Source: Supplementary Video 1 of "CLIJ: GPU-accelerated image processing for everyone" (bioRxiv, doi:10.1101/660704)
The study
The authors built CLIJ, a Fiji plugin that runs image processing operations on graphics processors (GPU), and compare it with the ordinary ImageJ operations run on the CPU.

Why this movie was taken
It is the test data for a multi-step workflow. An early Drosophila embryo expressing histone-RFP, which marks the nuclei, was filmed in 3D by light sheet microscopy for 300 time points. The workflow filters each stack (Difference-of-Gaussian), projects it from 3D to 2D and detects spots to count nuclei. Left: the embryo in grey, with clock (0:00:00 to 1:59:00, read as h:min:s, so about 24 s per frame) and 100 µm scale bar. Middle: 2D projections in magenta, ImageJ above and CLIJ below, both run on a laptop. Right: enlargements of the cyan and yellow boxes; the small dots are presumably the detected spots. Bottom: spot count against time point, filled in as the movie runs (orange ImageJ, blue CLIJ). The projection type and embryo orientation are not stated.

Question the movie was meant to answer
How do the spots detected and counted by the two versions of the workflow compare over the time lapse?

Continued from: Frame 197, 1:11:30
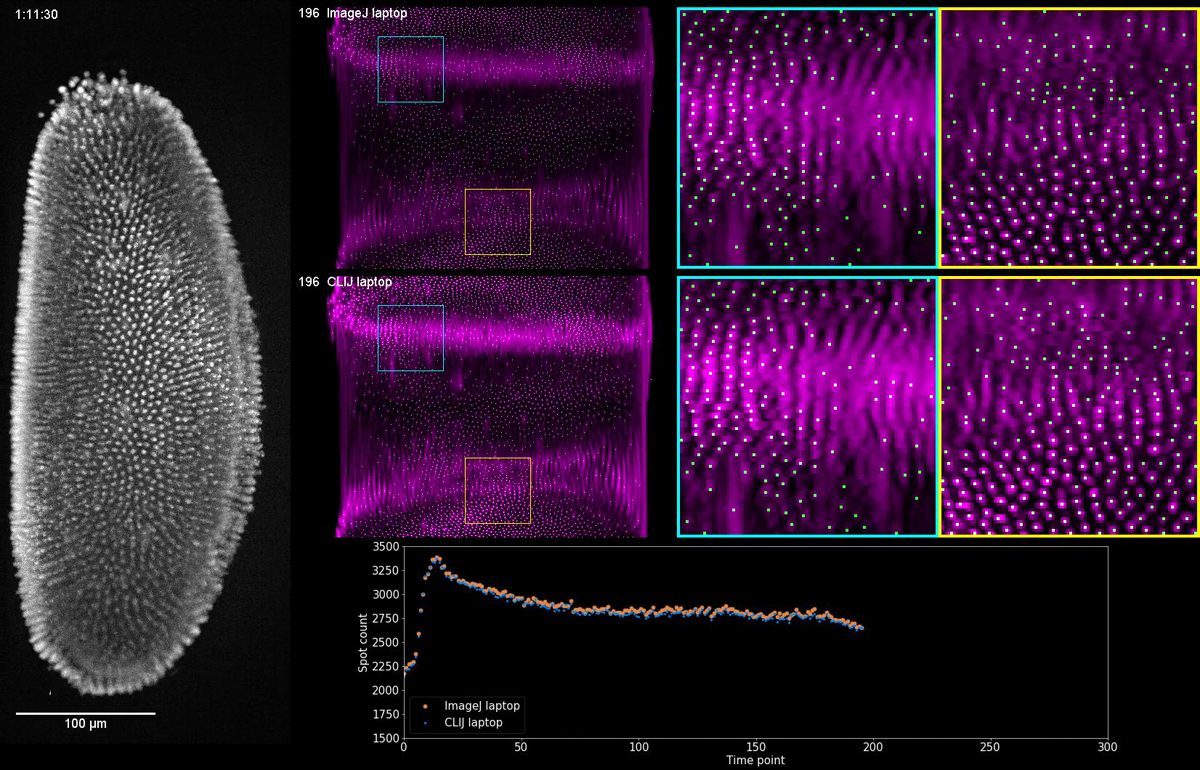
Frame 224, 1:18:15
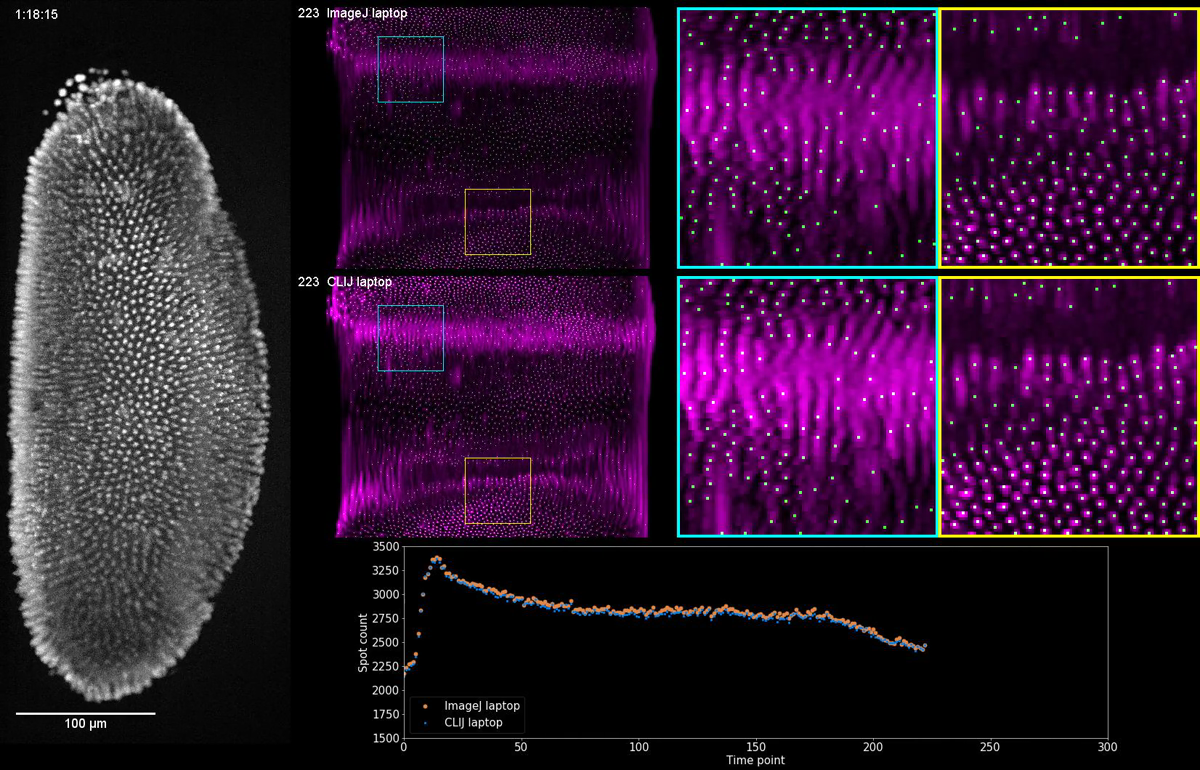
The embryo's ventral mesoderm is now folding inside. The blurred strip along the convex flank has become a nearly nucleus-free, dark band with a sharp edge, clear by about 1:15. Lateral nuclei, lined up along that edge, then move as a sheet toward the midline. This strengthens the case for a ventral furrow: in other work, apically constricted cells lengthen, then shorten as they invaginate, pulling lateral ectoderm after them. Just behind the leading row the nuclei look more widely spaced, as expected if those cells are being stretched, though tilt toward the furrow could contribute.

The pole cells gather into a brighter, more distinct cluster on the shoulder opposite the furrow. This supports dorsal carriage by the posterior midgut primordium, although its pocket is not visible.

Both counts fall from about 2,650 to 2,450, fastest up to about 1:14, then more slowly before flattening near 1:17, when the strip is already clear. Nuclei are probably hidden inside rather than lost, and ImageJ and CLIJ record the same internalization.

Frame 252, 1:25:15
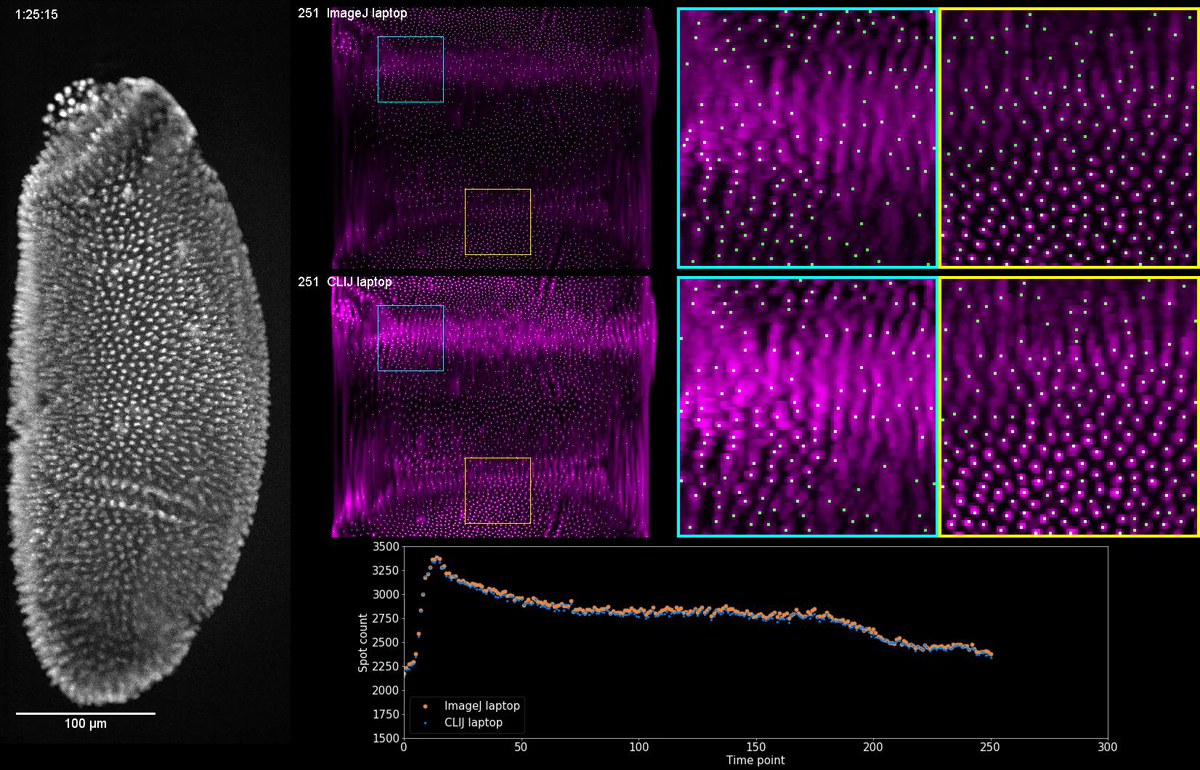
The embryo closes its ventral side and makes a second fold, probably the cephalic furrow. The nearly nucleus-free midline band fills within two to three minutes as lateral nuclei meet across it, and the middle of the flank becomes smooth, while notches remain near both ends of the seam. This fits ectoderm sealing over internalized mesoderm, with the ends closing last.

By about 1:21:45, two close rows of nuclei line up across the side, a third of the way from the anterior end, then sharpen and extend. In other work, Even-skipped and Buttonhead position this furrow: initiator cells shorten and draw neighbours inward. It may buffer compression between head and trunk. On the dorsal edge a separate notch, roughly 20 µm behind the furrow's line, deepens from about 1:19 and may be a transverse dorsal fold.

At the posterior, an oblique crease appears as the pole cells shift onto the dorsal shoulder, making carriage by a tilting posterior midgut plate more convincing. Nearby, a diffuse bright patch in the trunk sharpens into a compact cluster by about 1:24. Germband extension is probably starting, but cell intercalation cannot be followed here.

Both counts hold near 2,450, then slip together to about 2,370 from roughly 1:23, probably as the folds hide nuclei, with ImageJ slightly higher.

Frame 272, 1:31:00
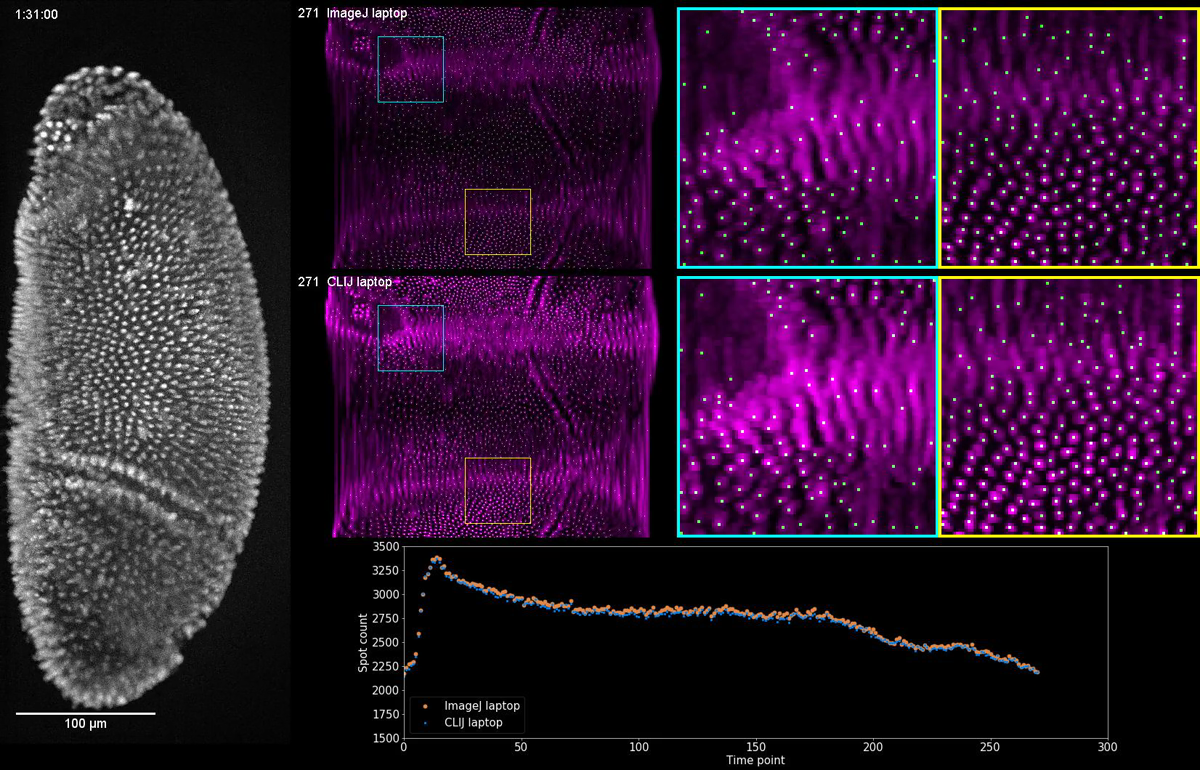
The embryo is starting germband extension and deepening its cephalic furrow. The pole cells travel roughly 25 µm headward along the dorsal shoulder, fastest in the last 90 s, and hardly project beyond the outline any more. They now sit in a dark hollow bordered by surface nuclei, while other nuclei cover the tip. This is the pocket missing earlier: the posterior midgut primordium is probably invaginating by apical constriction, driven in other work by Fog, Rho and myosin. Germband intercalation, which probably helps push this region forward, cannot be followed here.

At the head–trunk boundary, the paired rows brighten and part around a dark cleft reaching toward both flanks, as expected when initiator cells sink inward. Head nuclei become patchier, perhaps through early cycle 14 mitoses, but no daughter plates are clear. The compact cluster in the posterior trunk brightens further, and a second group brightens mid-trunk from about 1:27. The posterior cluster grew out of a blurred patch present since cellularization, so buried chromatin coming nearer the surface is likelier than new mitosis.

Both counts fall steadily from 2,370 to 2,190, agreeing closely, probably as nuclei are hidden in folds.

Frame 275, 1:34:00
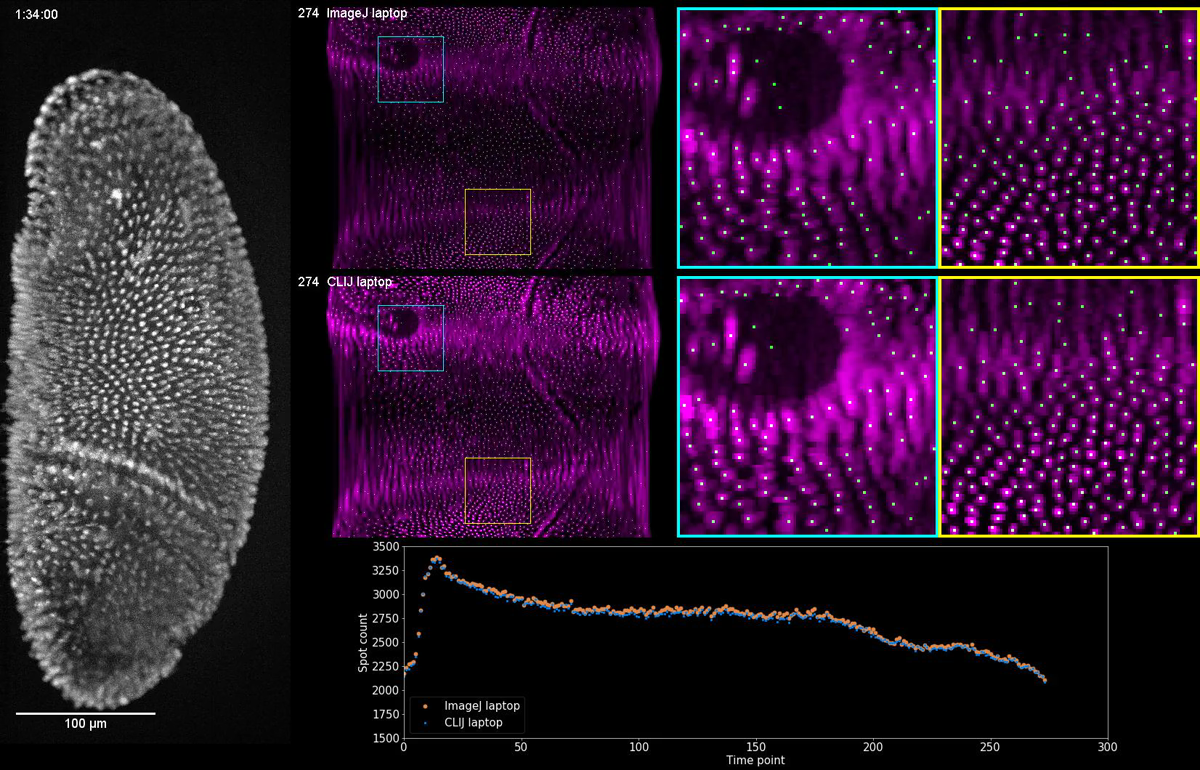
The embryo is carrying its germline into the posterior midgut pocket while the germband pushes forward. The bright group of pole cells leaves this view within about two minutes, and the projection shows a rounded, sharply bordered hollow with only two bright nuclei inside. The others have probably sunk out of reach rather than died. The hollow's front rim moves roughly 20–25 µm headward, as expected if apical constriction deepens the pocket while cell intercalation in the trunk drives it along the dorsal side, though neither is visible.

The cephalic furrow narrows: its front row of nuclei fades and its dark cleft thins, probably as the lips close over buried cells. The compact posterior trunk cluster persists and drifts toward the pocket; about ten minutes without separating since it sharpened makes mitosis unlikely, and dropped or dying nuclei beneath the layer fit better.

Both counts fall together from about 2,190 to 2,100. The steeper plot reflects sampling now at one minute per point; the rate, about 30 spots per minute, is unchanged. Both workflows also mark empty parts of the hollow.

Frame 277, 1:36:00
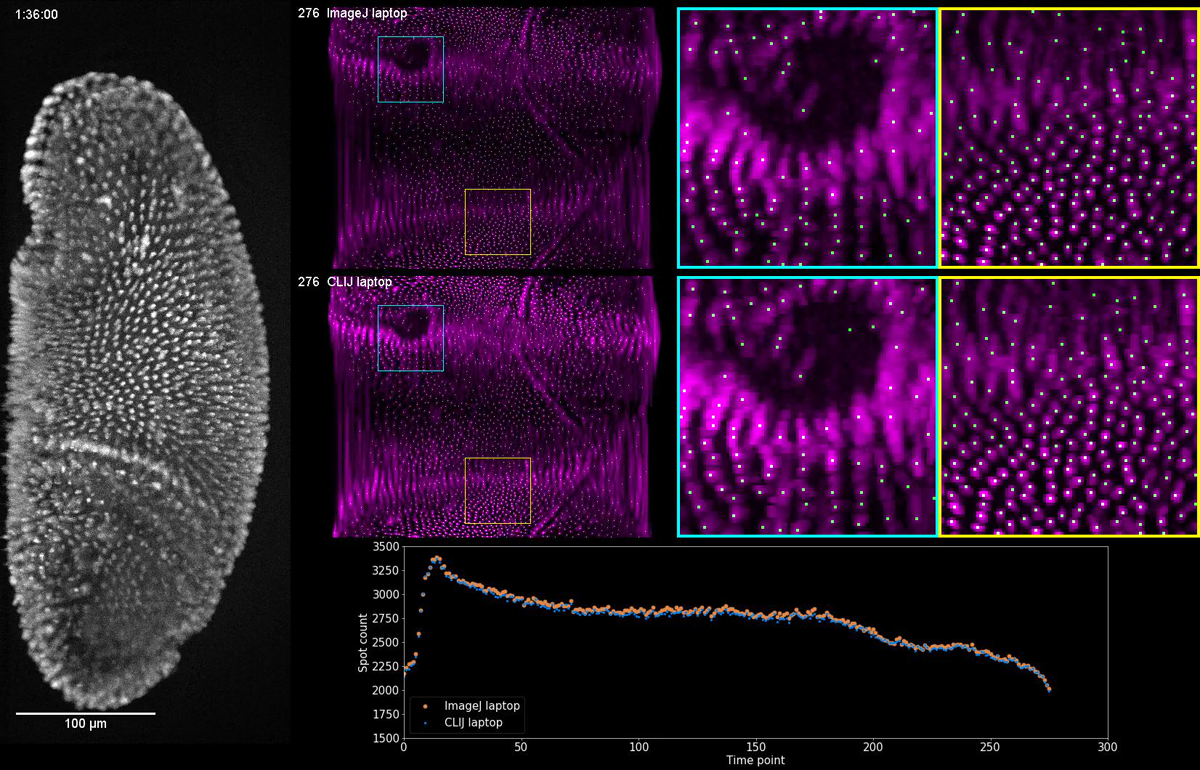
The germband keeps extending, carrying the posterior midgut pocket headward along the dorsal side. The hollow's front rim moves about another 15 µm in two minutes, and nuclei now fill the space behind it, so the pocket travels as a unit rather than only widening. In profile, the step where dorsal tissue drops into the pocket also shifts headward and deepens. In other work, this advance combines midgut contraction with trunk cell intercalation. Lateral trunk nuclei look more stretched and lined up in oblique rows, which would fit tissue flow but does not show neighbour exchange.

The two bright nuclei in the pocket fade, probably as the last visible pole cells sink deeper. The posterior trunk cluster dims, while the second bright group, nearer mid-trunk, becomes more compact; it never shows daughter plates, so buried chromatin or crowding is likelier than mitosis. The cephalic furrow's lip loses its bright row toward the ventral side.

Both counts drop from about 2,100 to 2,000, faster than before, still in close agreement, as expected if folding and crowding hide or merge more nuclei.

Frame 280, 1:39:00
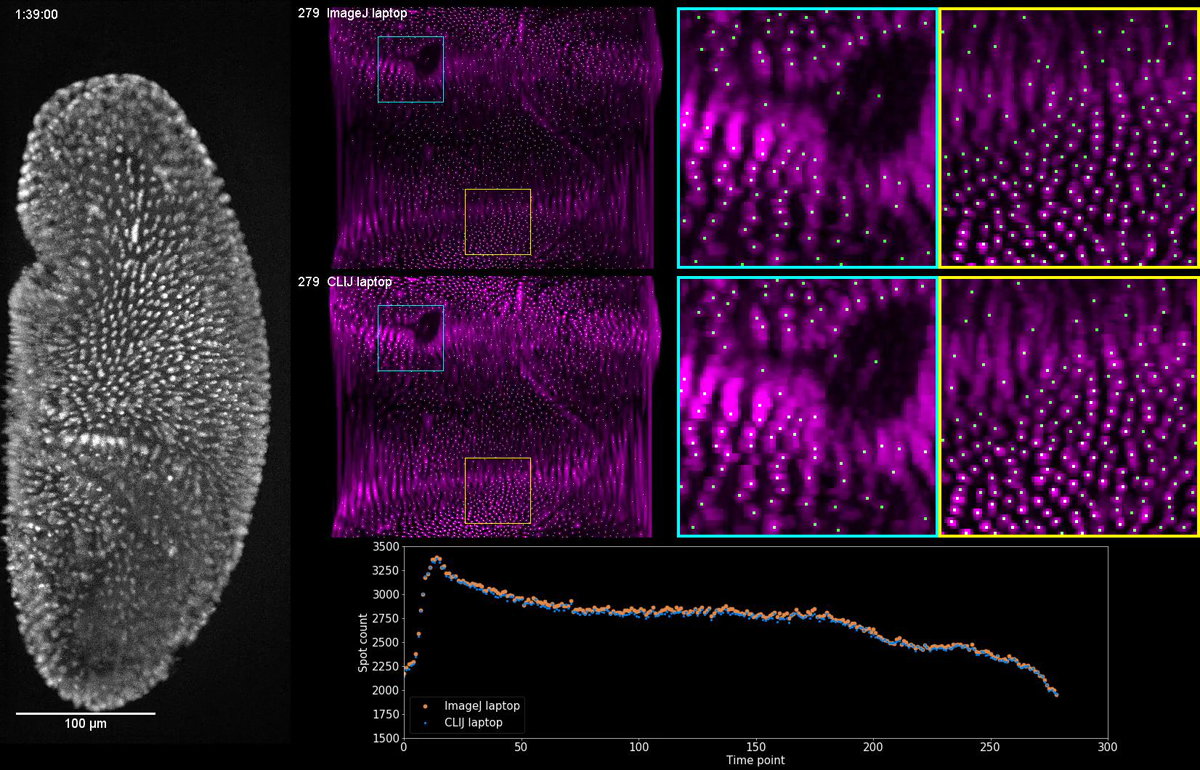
The embryo is in rapid germband extension, and the posterior midgut pocket travels headward with its contents. In three minutes its front rim advances roughly 17 µm and its rear rim about 25 µm, so the opening narrows while nuclei fill in behind. One faint nucleus rides along inside, so the last visible pole cells have not all sunk out of view. In profile, the dorsal step shifts the same way.

Lateral trunk nuclei line up in long oblique rows. The mid-trunk bright group drifts 10–15 µm tailward and stretches into a streak, opposite to the pocket's motion. This counterflow is expected as tissue converges toward the ventral midline, extends and turns onto the dorsal side. In other work, planar-polarized myosin shrinks junctions to drive this, but neighbour exchange cannot be followed here.

The cephalic furrow's bright row shortens and straightens, probably as more of its lip folds in. Head nuclei grow patchier, perhaps through early mitoses, though no daughter plates are clear.

Both counts ease together from about 2,000 to 1,950, more slowly than before.

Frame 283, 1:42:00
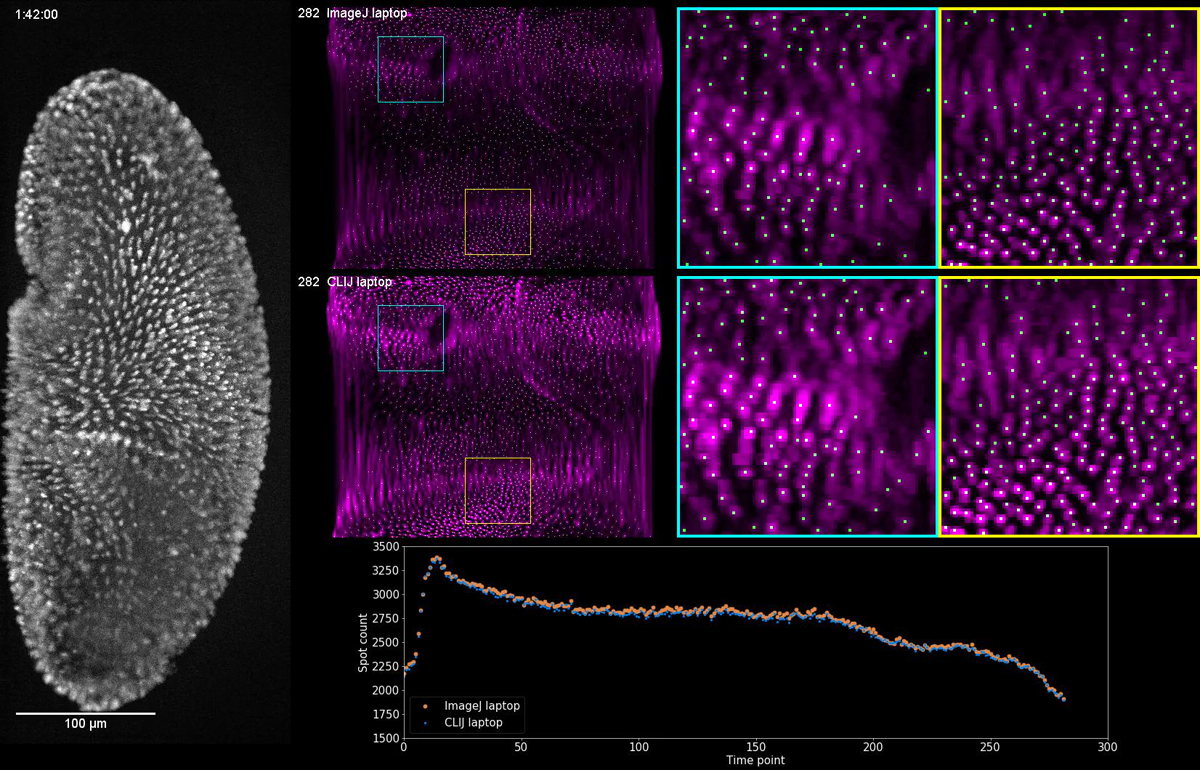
The embryo keeps extending its germband, about 40 minutes after cellularization was probably near its end. The nuclei behind the posterior midgut pocket move headward by roughly 8 µm per minute, following its rear rim, while its front rim makes only about 5, and in profile the dorsal step advances too. The pocket's dark opening therefore gets smaller, so it is probably closing or deepening over the pole cells as it travels. One spot still rides inside, but no clear nucleus stands out there, so my claim of a visible pole cell is weaker.

Trunk nuclei keep their long oblique rows, consistent with convergence and extension, though neighbour exchange remains untraceable. The mid-trunk bright streak rounds into a compact clump without separating; crowded, buried or dying nuclei are likelier than a mitosis lasting this long. The cephalic furrow's bright row dims and breaks up, probably as its lip rolls further inward.

Both counts ease from about 1,950 to 1,910, still agreeing closely, as expected if nuclei are hidden or merged.

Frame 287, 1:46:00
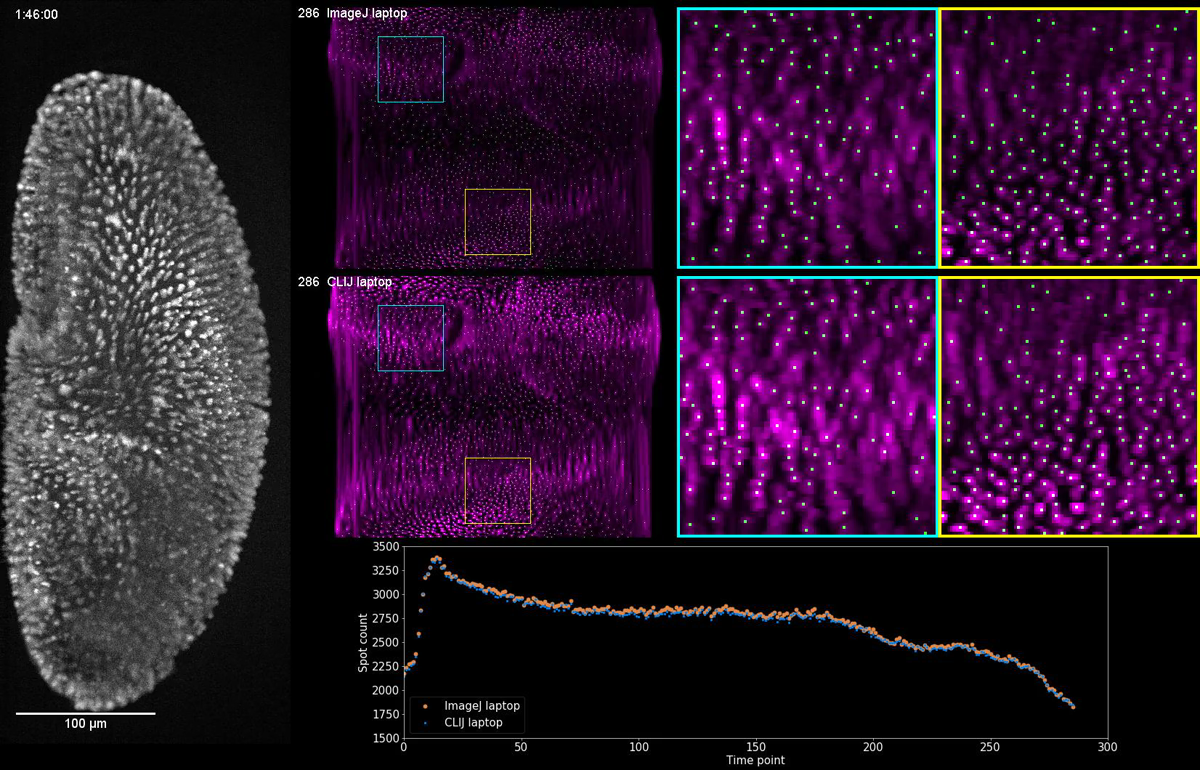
The embryo keeps extending its germband, and the posterior midgut pocket continues headward at roughly 4–6 µm per minute, slower than before. Nuclei fill the tissue behind the pocket, and the dorsal step in profile advances with it, so pocket and trunk still move as one sheet.

The trunk now loses some of its order: its long oblique rows break into shorter, irregular patches, and ventrolateral nuclei become larger, brighter and blotchier, mainly after 1:44. Cell rearrangement and layering could do this. In other work, patterned cycle 14 mitoses, triggered by String (Cdc25), are under way by this stage, so condensing chromatin is plausible, but no clear daughter plates appear. The mid-trunk clump dims without visible separation.

The cephalic furrow's row brightens again into a continuous line by about 1:44, then tilts and breaks up by 1:46; my earlier claim that its lip was steadily rolling in was premature.

Both counts fall together from about 1,910 to 1,820, mostly in the last two minutes, probably because blurred or overlapping nuclei merge.

